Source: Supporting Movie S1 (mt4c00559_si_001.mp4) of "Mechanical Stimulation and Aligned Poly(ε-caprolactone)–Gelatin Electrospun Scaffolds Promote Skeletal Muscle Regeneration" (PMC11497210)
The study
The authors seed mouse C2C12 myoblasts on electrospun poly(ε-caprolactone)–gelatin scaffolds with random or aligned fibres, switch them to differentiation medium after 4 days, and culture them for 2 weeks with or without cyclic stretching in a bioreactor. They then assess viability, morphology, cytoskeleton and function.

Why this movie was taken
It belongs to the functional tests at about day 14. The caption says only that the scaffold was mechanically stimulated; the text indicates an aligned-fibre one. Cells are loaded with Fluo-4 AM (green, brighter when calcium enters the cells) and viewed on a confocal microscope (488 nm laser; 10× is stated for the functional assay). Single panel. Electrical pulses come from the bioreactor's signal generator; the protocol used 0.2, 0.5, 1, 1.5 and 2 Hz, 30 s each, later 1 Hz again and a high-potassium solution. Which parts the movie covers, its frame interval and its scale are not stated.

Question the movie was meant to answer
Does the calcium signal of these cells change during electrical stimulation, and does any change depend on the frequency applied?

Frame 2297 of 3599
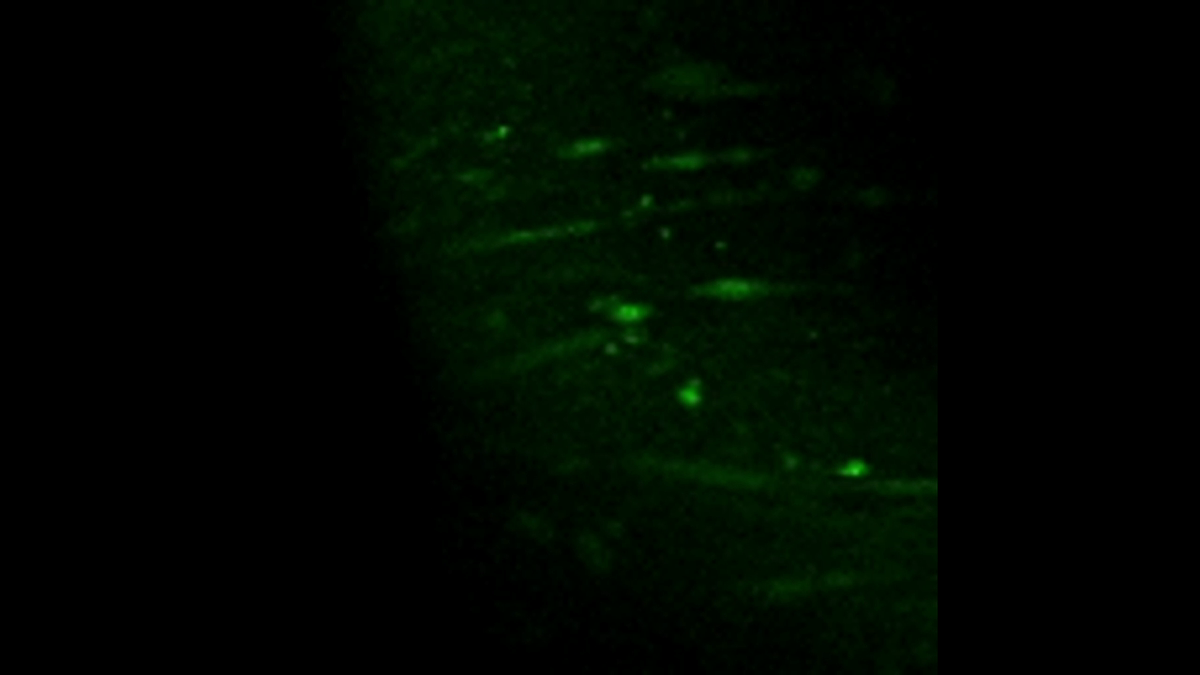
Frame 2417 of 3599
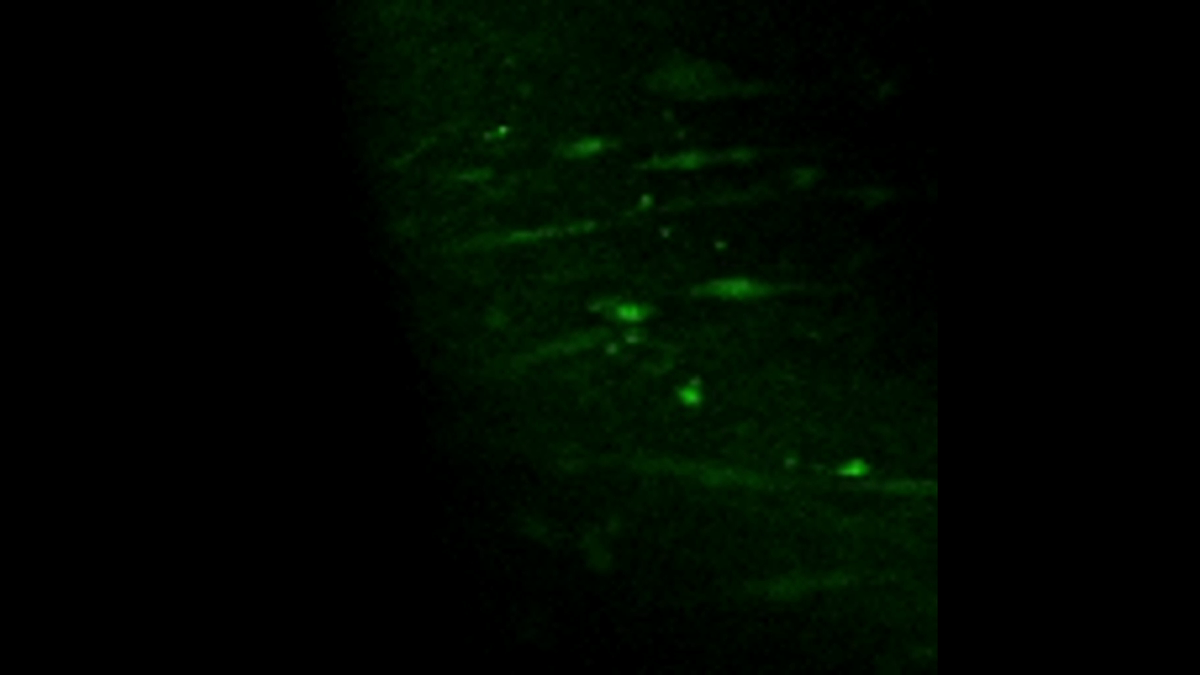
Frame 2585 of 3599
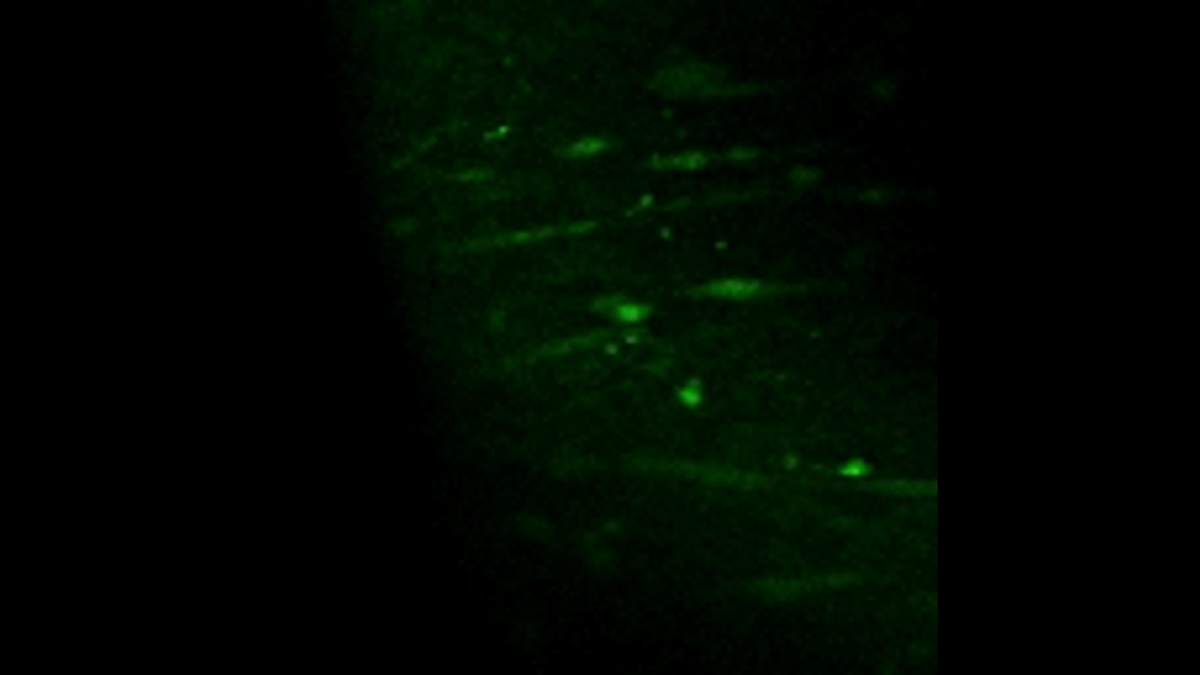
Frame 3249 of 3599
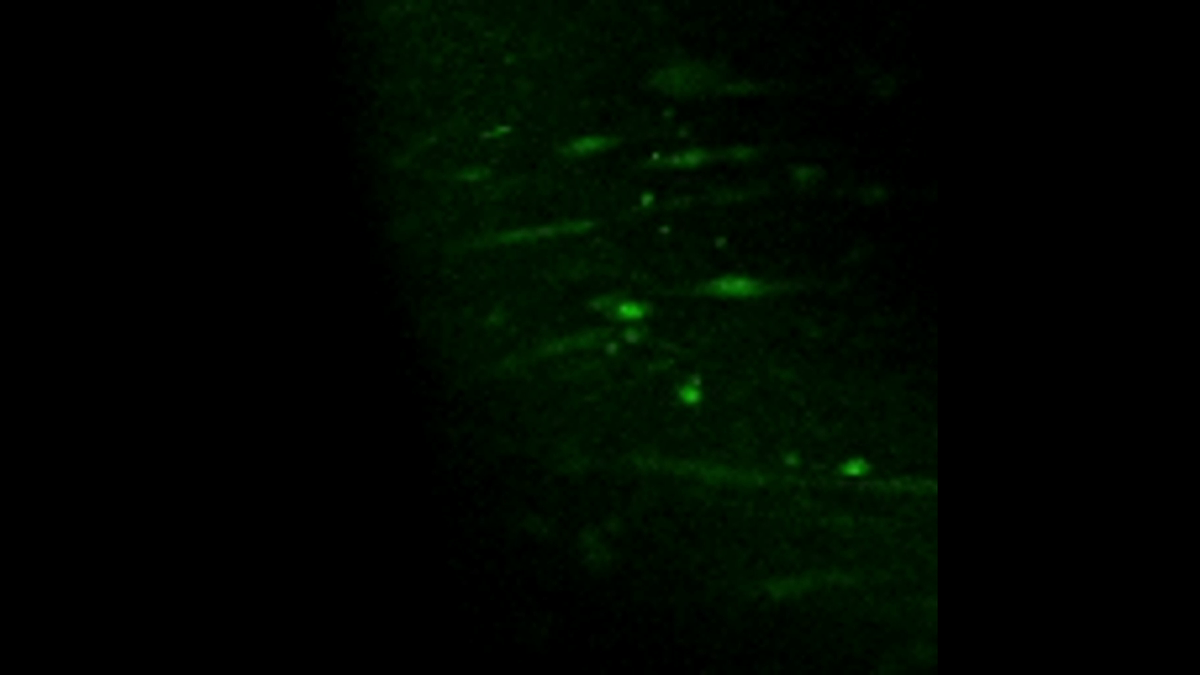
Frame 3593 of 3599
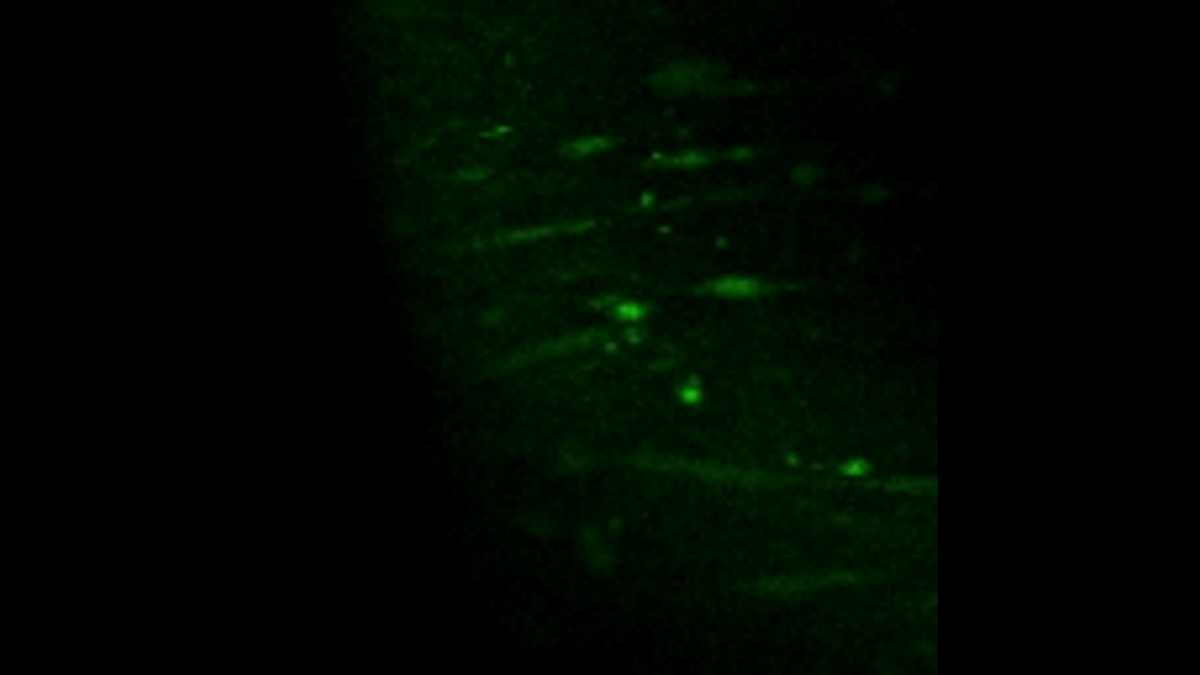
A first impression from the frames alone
Cells silent to every electrical train respond strongly to high potassium. Seen: the short spindle shows no detectable pulse response in any block, yet more than doubles its Fluo-4 signal under the K+ label (frame 2874) before the other cells. The spindle above the cluster barely answers pulses but rises clearly by frame 2977. Known: high potassium depolarises the membrane steadily without an action potential. Inference: these cells have a calcium source but fail at the electrical step, through too few sodium channels, short length in the field, or lack of contact with excitable neighbours. They may be less mature cells whose calcium machinery precedes their excitability. Scoring function from pulses alone would undercount them.

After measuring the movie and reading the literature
Pulse-silent muscle cells still answer high potassium
In one field of cultured mouse muscle cells, two cells showed little or no calcium response to electrical pulses that drove their neighbours, and a third showed only a few weak flashes, yet all three brightened clearly under high potassium.

Muscle cells release calcium when their membrane is depolarised, but a brief pulse must first bring the membrane to threshold, normally through a sodium-driven action potential. High potassium skips that step. A cell deaf to pulses yet responsive to potassium should have working calcium machinery behind a weak trigger.

What could not be tested comes first. There is one movie and one potassium exposure, without a flow control, voltage record, drug or stain. I could use about one frame per second, so 1 and 2 Hz are weak tests; silence rests on 0.2, 0.5 and 1.5 Hz. The cause is untested.

The pattern itself is there. Of 15 potassium-positive structures, 7 fail the pulse test; after merging parts that may belong to responding fibres, 2 of 12 are pulse-negative and a third is nearly so. The short spindle near the upper edge stays within 3% of baseline on average in all trains, then nearly triples its background-subtracted signal. A thin fibre behaves likewise. The spindle above the cluster gives a few weak flashes at the start of 1.5 Hz and a slower potassium rise. A neighbour 100 pixels from the short spindle answers every train. Drift, focus, saturation and haze do not explain the flare.

One result goes against complete silence. The short spindle has a possible 0.5 Hz signal, about 5% of a responder and 3 sd above null; it is confined to the cell and is not haze from its neighbour, though a phase-free test does not confirm it. "Silent or very weak" is the fair wording. I also withdraw the opposite case: the cell that answers fast trains has a weak potassium rise after all.

Low excitability fits best. C2C12 recordings show L-type calcium current but rarely sodium current during differentiation, and C2C12 myotubes have immature membranes. Short length in the field is weakened by the responsive neighbour of similar visible size and angle, but one fibre answering pulses at only one end keeps local geometry alive. A depolarised resting potential would look the same. Near-constant osmolarity speaks against osmotic shock. "Less mature" remains inference.

The paper reports recovery with 1 Hz and potassium. Figure 7e shows no distinguishable trace flat through every train with a tall potassium peak, and I found no mention of such cells. Non-responders to pulses are already implied: about 80% of C2C12 myotubes contract. What is left as new is following the same few cells from pulses into potassium. In this field, pulse responses alone would undercount cells able to raise calcium.

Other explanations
1. Geometry or local field below threshold (18%). Against: E1, about 100 px away, has similar K+-map body length (42 v 48 px) and angle (5 v 9 degrees) and answers every train. For: membrane ends, field direction and strength unknown; F1's right end is pulse-negative.
2. Depolarised resting potential with inactivated sodium channels (15%). Less differentiated C2C12 cells rest near -20 to -42 mV; not separable here, though a very depolarised cell should gain less from K+.
3. Missed brief transients (7%). The same sampling catches responders at 0.2, 0.5 and 1.5 Hz; only unusually fast or differently timed events could hide.
4. Flow, KCl loading or ATP from neighbours instead of depolarisation (8%). NaCl 140 to 30 and KCl 2.5 to 110 mM is nearly iso-osmotic, which speaks against simple osmotic shock. S1 precedes its resolved neighbours, against relay; no flow control exists.
5. Coincident spontaneous event (<2%): none in S1 in the preceding 2790 frames, and many cells rise together.
6. Drift, focus, saturation or scaling (<1%): see; compact bright bodies are flat or nearly so.

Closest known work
Nearest: PMC13072967 (passages opened), C2C12 patch clamp: L-type the only Ca conductance, Na current in rare cells. Same: predicts calcium machinery without excitability. Differs: no pulse-versus-K+ imaging of one cell.
PMC4650824 (passages opened): immature C2C12 membranes; training gain insensitive to TTX, blocked by nifedipine. Differs: optogenetic, no KCl comparison.
PMC3534077 (passages opened): about 80% of C2C12 myotubes contract to 1 Hz pulses. Differs: non-responders not tested with K+.
PMC5593883 (passages opened): compares depolarising methods; non-uniform fields, diffusion-limited K+. 
PMC6166488 and PMC4561302, passages opened: KCl only, and pulses plus a chemical agonist.
Left as new: following the same C2C12 cells from pulses into K+ and finding 2-3 of 12 that separate the two.

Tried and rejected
Drift, focus, saturation and background as cause of the flare: rejected. Haze from E1 as source of S1's small 0.5 Hz signal: tested and rejected (ring slope -0.0004), so my earlier inference was wrong. Cell K as a K+-negative cell: withdrawn. Length as sole cause: weakened by E1. Denser frames: unavailable, the viewer snaps to every 6th. Nine searches found no report of a per-cell pulse-silent, K+-positive C2C12 subset.

